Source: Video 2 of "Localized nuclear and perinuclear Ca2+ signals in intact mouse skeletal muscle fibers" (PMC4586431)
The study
The authors enzymatically isolate living toe (interosseus) muscle fibers from adult wild-type C57 mice, possibly with satellite cells still attached. They image calcium by confocal microscopy, mostly during treatment with a hypertonic solution (50 mmol/l CaCl2, about 420 mOsm), and relate it to the position of the nuclei.

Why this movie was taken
The file has no descriptive caption, so its exact figure and solution are not certain; it is probably a wild-type fiber in the hypertonic solution. Left panel: calcium indicator Fluo-4 (green, brighter when calcium rises), with one region outlined in yellow. Right panel: the same field with a red signal added, most likely the DNA dye HCS NuclearMask Deep Red, which marks nuclei. The yellow outline matches the position of the lower red structure. There are 11 frames; the paper's image series took 0.82 s per image, but no clock is printed. The scale bar is unlabelled, probably 10 µm.

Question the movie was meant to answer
Does calcium change during the recording, and if so where and when, relative to the nuclei and the rest of the fiber?

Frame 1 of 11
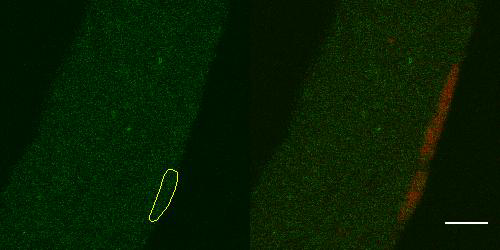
This living toe-muscle fiber is a single multinucleate cell, its interior packed with myofibrils and its nuclei pushed out beneath the surface membrane. In skeletal muscle generally, resting cytosolic calcium is held near 100 nmol/l because SERCA pumps it into the sarcoplasmic reticulum (SR). Membrane depolarization, sensed by the voltage sensor Cav1.1 in the T-tubules, opens the SR release channel RyR1. Hypertonic shrinkage can loosen that control in other recordings and allow local release events, or sparks. Calcium can also enter nuclei through their pores or come from stores in the nuclear envelope, with possible effects on transcription. The experiment asks whether, under probable osmotic stress, calcium signals arise at nuclei or across the fiber.

At this moment the fiber is at rest: Fluo-4 is dim and nearly even across the cytoplasm, with no wave or hot spot at the edge. A few tiny brighter points in the interior could be small release events, dye trapped in organelles, or noise; one frame cannot separate these. Two elongated structures carrying the probable nuclear dye lie end to end along one margin, as expected for myonuclei seen edge-on, though an attached satellite cell would sit there too. The lower, outlined one shows no more Fluo-4 signal than the neighbouring cytoplasm, giving a quiet baseline.

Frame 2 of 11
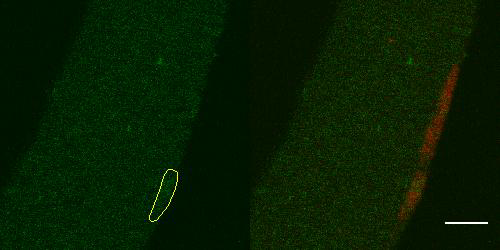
The outlined nucleus begins to differ from the rest of the fiber: its Fluo-4 rises to about 1.2 times the frame 1 level, mostly in the upper half. That step is larger than nearly all the frame-to-frame changes of equal areas of cytoplasm. The longer neighbouring nucleus and the cytoplasm do not follow, and the nuclear dye is unchanged, so this is probably a small local calcium rise in or around one nucleus rather than a shift of focus. One image cannot yet say how long it will last or whether the calcium lies in nucleoplasm or thin overlying cytoplasm.

Elsewhere the fiber is at rest: Fluo-4 stays low and nearly even, so the SR is probably taking up calcium as fast as it leaks out, with no fiber-wide release. The brightest interior point persists at the same place. If frames are about 0.82 s apart, that argues against a single spark, which in muscle generally lasts only tens of milliseconds, and favours dye held in an organelle or a site that releases repeatedly. A second point deeper in the fiber has dimmed without disappearing.

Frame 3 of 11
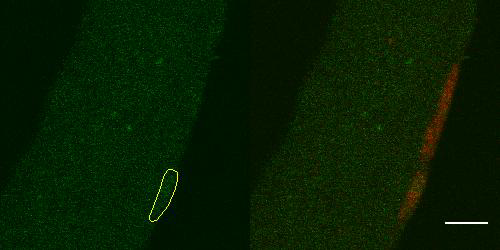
The outlined nucleus keeps its raised Fluo-4, still about 1.2 times the first image and strongest in the upper half, while its longer neighbour stays at the cytoplasmic level. Holding the same level for a second image, in the same place, makes a chance fluctuation unlikely and fits a sustained, low-level calcium source at this nucleus. It has not grown, so there is a small standing rise but no large nuclear transient.

The fiber as a whole stays at rest: cytoplasmic Fluo-4 has not risen and no wave has started, so SR release and SERCA uptake still look balanced. The upper interior point that persisted through the first two frames has dimmed somewhat, and the second point has brightened again. A third, fainter point beside it, already visible in frame 1, has also strengthened. These sites vary in strength at fixed positions. Brief, repeated openings of small RyR1 clusters could do that, but so could small indicator-holding organelles moving slightly through the focal plane.

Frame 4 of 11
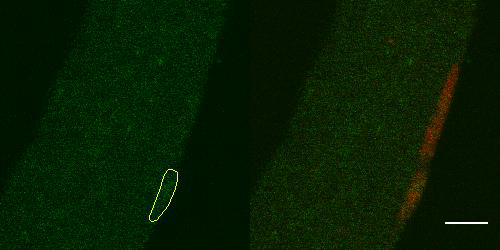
The outlined nucleus still holds its raised Fluo-4, now for a third image, and the signal reaches a little further into its lower half. The longer neighbour stays at the cytoplasmic level. A rise kept up for a second or more at one nucleus, with the nuclear dye steady, suggests calcium being supplied about as fast as it is pumped or diffuses away. A difference in indicator content alone would not explain why the nucleus was dimmer in frame 1.

The fiber otherwise remains at rest, with no rise in cytoplasmic Fluo-4. Of the two neighbouring interior points, the fainter has sunk into the background and the other has roughly halved but can still be found, while the upper point is unchanged. No comparable new site has lit up. Closing of small RyR1 clusters would dim such points, but drift of an organelle out of focus, or noise, would look the same. Either way, nothing spread from these sites, so neighbouring release units were not recruited.

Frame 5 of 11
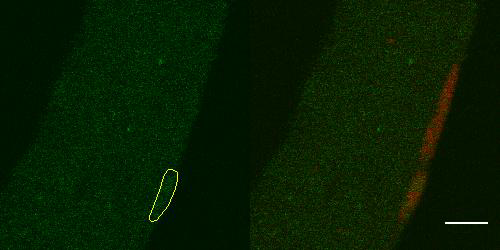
The outlined nucleus keeps its Fluo-4 raised at about the level it reached in frame 2, without further growth, and its longer neighbour is unchanged. A low, sustained rise at one nucleus therefore continues, with no larger nuclear transient on top of it.

The fiber is still at rest, with cytoplasmic Fluo-4 low and even. The upper interior point is slightly brighter at its fixed position, and the deeper point that dimmed in frame 4 has returned to the brightness it had in frames 1 and 3. Recurrence at the same places makes random noise less likely. If each spot is sampled only about once every 0.82 s, catching sparks of tens of milliseconds there so often would require very frequent firing, so a long-lived leak or a fixed, indicator-holding organelle is more probable. In other intact mammalian fibers, osmotic sparks are restricted to the fiber periphery (PMC3184157). Apart from the outlined nucleus, which itself lies at the margin, no release site is evident there.

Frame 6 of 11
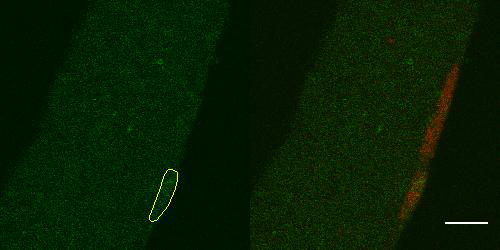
The outlined nucleus takes a second step up: Fluo-4 climbs to about 1.35 times the frame 1 level, and to about 1.5 times in the upper half, where the tip of the nucleus now lights up for the first time. The lower half hardly changes, the longer neighbour stays near the cytoplasmic level, and the nuclear dye is steady. The step exceeds nearly all changes of equal areas of cytoplasm, so it is probably a local calcium increase at one end of one nucleus. Calcium could be entering through nuclear pores from nearby SR, or leaving the nuclear envelope. In other intact mammalian fibers, osmotic release is likewise peripheral (PMC3184157). Thin cytoplasm overlying the nucleus could carry part of the signal.

The fiber still holds its cytoplasmic calcium low and even, with no wave or recruitment around its interior sites. The deeper interior point is still there at the same position and the upper point also persists. Lasting across consecutive images without spreading adds to the case for indicator held in fixed organelles or a slow, long-lived leak, and against brief sparks.

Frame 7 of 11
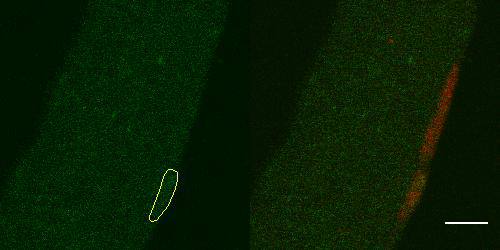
The outlined nucleus loses part of its latest rise: Fluo-4 falls from about 1.35 to about 1.2 times the frame 1 level, the level it held over frames 2 to 5. It does not go back to rest, and the upper tip stays brighter than in the first five images. Release at that end therefore probably weakened while SERCA, buffers and diffusion removed calcium, leaving a smaller source still active. The longer neighbour is unchanged, so the difference between the two nuclei persists.

The fiber still keeps cytoplasmic calcium low and even, and its interior sites do not recruit their surroundings. The deeper point prominent in frames 5 and 6 has dimmed, the fainter site beside it is about the same, and the upper point persists. All three hold their positions, so calcium is not visibly travelling from one to the next. Fixed positions fit organelles holding indicator, or long-lived leaks. The unequal changes could come from small focal shifts, noise or intermittent release, which this sampling cannot separate.

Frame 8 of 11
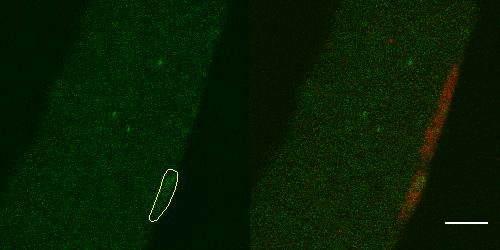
The outlined nucleus brightens again at the same end. Fluo-4 in its upper half is about 1.5 times the frame 1 level, concentrated in a compact patch at and just below the tip, roughly 4 µm long if the scale bar is 10 µm. The lower half does not follow, the longer neighbour stays at the cytoplasmic level, and the dye of both nuclei is unchanged in strength and position. Return to one place supports a fixed calcium source at that end of the nucleus, such as the envelope or adjoining SR, acting in pulses.

The fiber now also shows its three interior sites bright at once, each at its earlier position, while Fluo-4 in the cytoplasm between them stays low and even. Calcium spreading from one site to the others should have raised the intervening cytoplasm, though a fast rise could fall between images. The coincidence hints at a shared cause, such as a slight focal change that affects tiny structures more than nuclei. Simultaneous local release, or chance, remains possible.

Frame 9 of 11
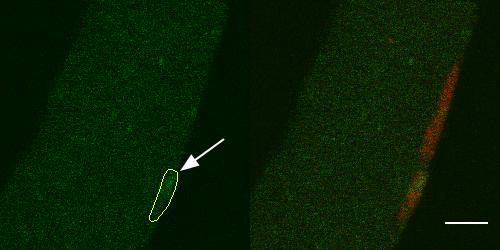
The outlined nucleus reaches its strongest Fluo-4 signal so far. Its upper half is now about 1.8 times the frame 1 level and twice the neighbouring cytoplasm, and the patch has lengthened from the tip toward the middle of the nucleus, to roughly 7 µm if the scale bar is 10 µm. The lower part of the nucleus stays near its earlier level, so calcium, or the sites supplying it, has extended along only part of this nucleus. The authors' arrow marks it here. The size of the change, with both nuclear dye signals steady, makes a real local calcium transient the best reading.

The calcium could come from the nuclear envelope or from adjoining SR and pass through nuclear pores. Nearly all the added signal lies within the nuclear outline, but this optical section cannot exclude thin cytoplasm above or below. The longer neighbour shows no match, the wider cytoplasm stays low and even, and the three interior sites dim as the nucleus brightens. Neither fiber-wide SR release nor one shared focal effect explains that.

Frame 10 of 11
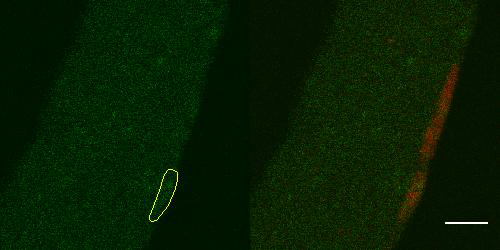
The outlined nucleus loses most of its rise within one image, probably under a second. Its tip drops to the resting level and the signal contracts to a small remnant further along the upper half, leaving the nucleus overall at about 1.2 times the frame 1 level. The nuclear dye keeps its place and strength, so loss of focus is unlikely. A climb over frames 8 and 9 followed by this fall is the course of a brief local calcium transient. The source probably weakened or closed, and calcium then left through nuclear pores, bound to buffers and was pumped by SERCA into the SR or nuclear envelope.

As the nucleus dims, the cytoplasm immediately inward of its upper half brightens slightly in a few small patches, more than almost any cytoplasmic area varies in this recording. Calcium leaving the nucleus or fresh release from adjoining SR could cause this, though it is seen in only one image. Elsewhere the cytoplasm stays low and the longer nucleus shows no rise. A faint point at the fiber margin beyond that neighbour, slightly raised over the previous two images, is now at its brightest.

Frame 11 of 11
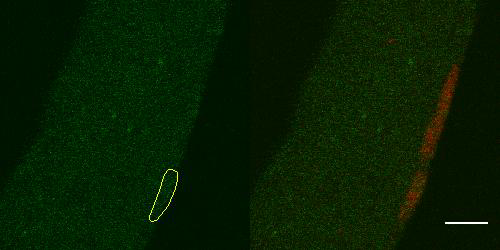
The outlined nucleus has returned close to its starting level: Fluo-4 in its upper half is within about a tenth of frame 1, while its nuclear dye stays in place. The cytoplasm just inward of it, briefly brighter in frame 10, is back to its usual level too. Clearance from the peak therefore took two images, about 1.6 s at the paper's rate. The interior sites brighten slightly again at their old positions as the nucleus dims, so one focal or image effect does not easily explain both. Their repeated return still favours indicator-holding organelles or recurring leaks. The marginal point is back at its usual level; a short local release there is possible but close to the noise.

Across the recording, the wider cytoplasm stayed low and even and the longer nucleus never showed a matching rise. The calcium change was a local one, in or around the upper half of one nucleus: a small sustained rise from frame 2, stronger at frame 6, peaking at frame 9 and cleared by frame 11. Its size stands well above the noise. Its source, nuclear envelope or adjoining SR, is unresolved.

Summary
A skeletal muscle fiber keeps resting cytosolic calcium low by pumping it into the SR with SERCA while RyR1 channels stay mostly shut. Its nuclei lie beneath the surface membrane and can receive calcium through their pores from nearby SR, or from stores in the nuclear envelope. At the paper's 0.82 s per image, the movie lasts about 8 s. Throughout, the wider cytoplasm stayed low and even in Fluo-4, with no wave or fiber-wide release, while three interior points varied at fixed positions.

The outlined nucleus began close to the cytoplasmic level (frame 1, 0 s) and stepped to about 1.2 times that signal over frames 2 to 5 (0.8–3.3 s). Its upper half strengthened to about 1.5 times at frame 6 (4.1 s), partly fell at frame 7, rose again at frame 8 and peaked at about 1.8 times at frame 9 (6.6 s), when the patch also lengthened toward the middle of the nucleus. It fell sharply at frame 10 (7.4 s), as the cytoplasm just beside it brightened slightly for one image, and was near baseline at frame 11 (8.2 s). The nuclear dye stayed steady and the longer neighbouring nucleus never responded.

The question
Yes. Calcium probably rose in or just around the outlined nucleus, mainly in its upper half, and not detectably at the longer nucleus or across the fiber. Frames 1, 9 and 11 show it best: baseline, peak with the authors' arrow, and return. Frames 2, 6 and 8 show a stepwise, halting build-up. The peak is well outside the variation of equal areas of cytoplasm, and the steady nuclear dye argues against focus drift.

The ratios are in displayed brightness, Fluo-4 is uncalibrated, and one optical section cannot separate nucleoplasm from thin perinuclear cytoplasm. With the solution uncertain and no control, the movie does not show that osmotic stress caused the rise. In other work, wild-type fibers do release calcium locally more often in hypertonic solution with 50 mmol/l calcium (PMC2575405).

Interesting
First, the signal favoured half of one nucleus and pulsed at the same end. Free calcium should tend to even out along a nucleus, although in heart cells it diffuses more slowly in nucleoplasm than in cytoplasm (PMC6373492). A patch kept over several images therefore suggests a sustained local source, such as envelope or adjoining SR. Confidence is moderate for the local pulses, low for the source. Another movie of this study shows brief bright sites in the cytoplasm bordering a nucleus whose interior stays flat, so release beside nuclei is a serious alternative. Faster line scans with a nucleus-targeted calcium sensor and an envelope marker would test this.

Second, two adjacent nuclei behaved differently. They might have different local calcium stores, or the outlined one could belong to an attached satellite cell with its own calcium control. The difference is well supported here, its cause unknown. Pax7 and laminin staining after imaging would identify the cell, and longer recordings would show whether the same nucleus responds again.

Third, interior points recurred at fixed positions without spreading. They probably mark indicator-holding organelles, though recurring SR leaks remain possible. Confidence is high for recurrence, low for cause. Mitochondrial or lysosomal co-labelling, fast imaging and RyR1 block would separate these.

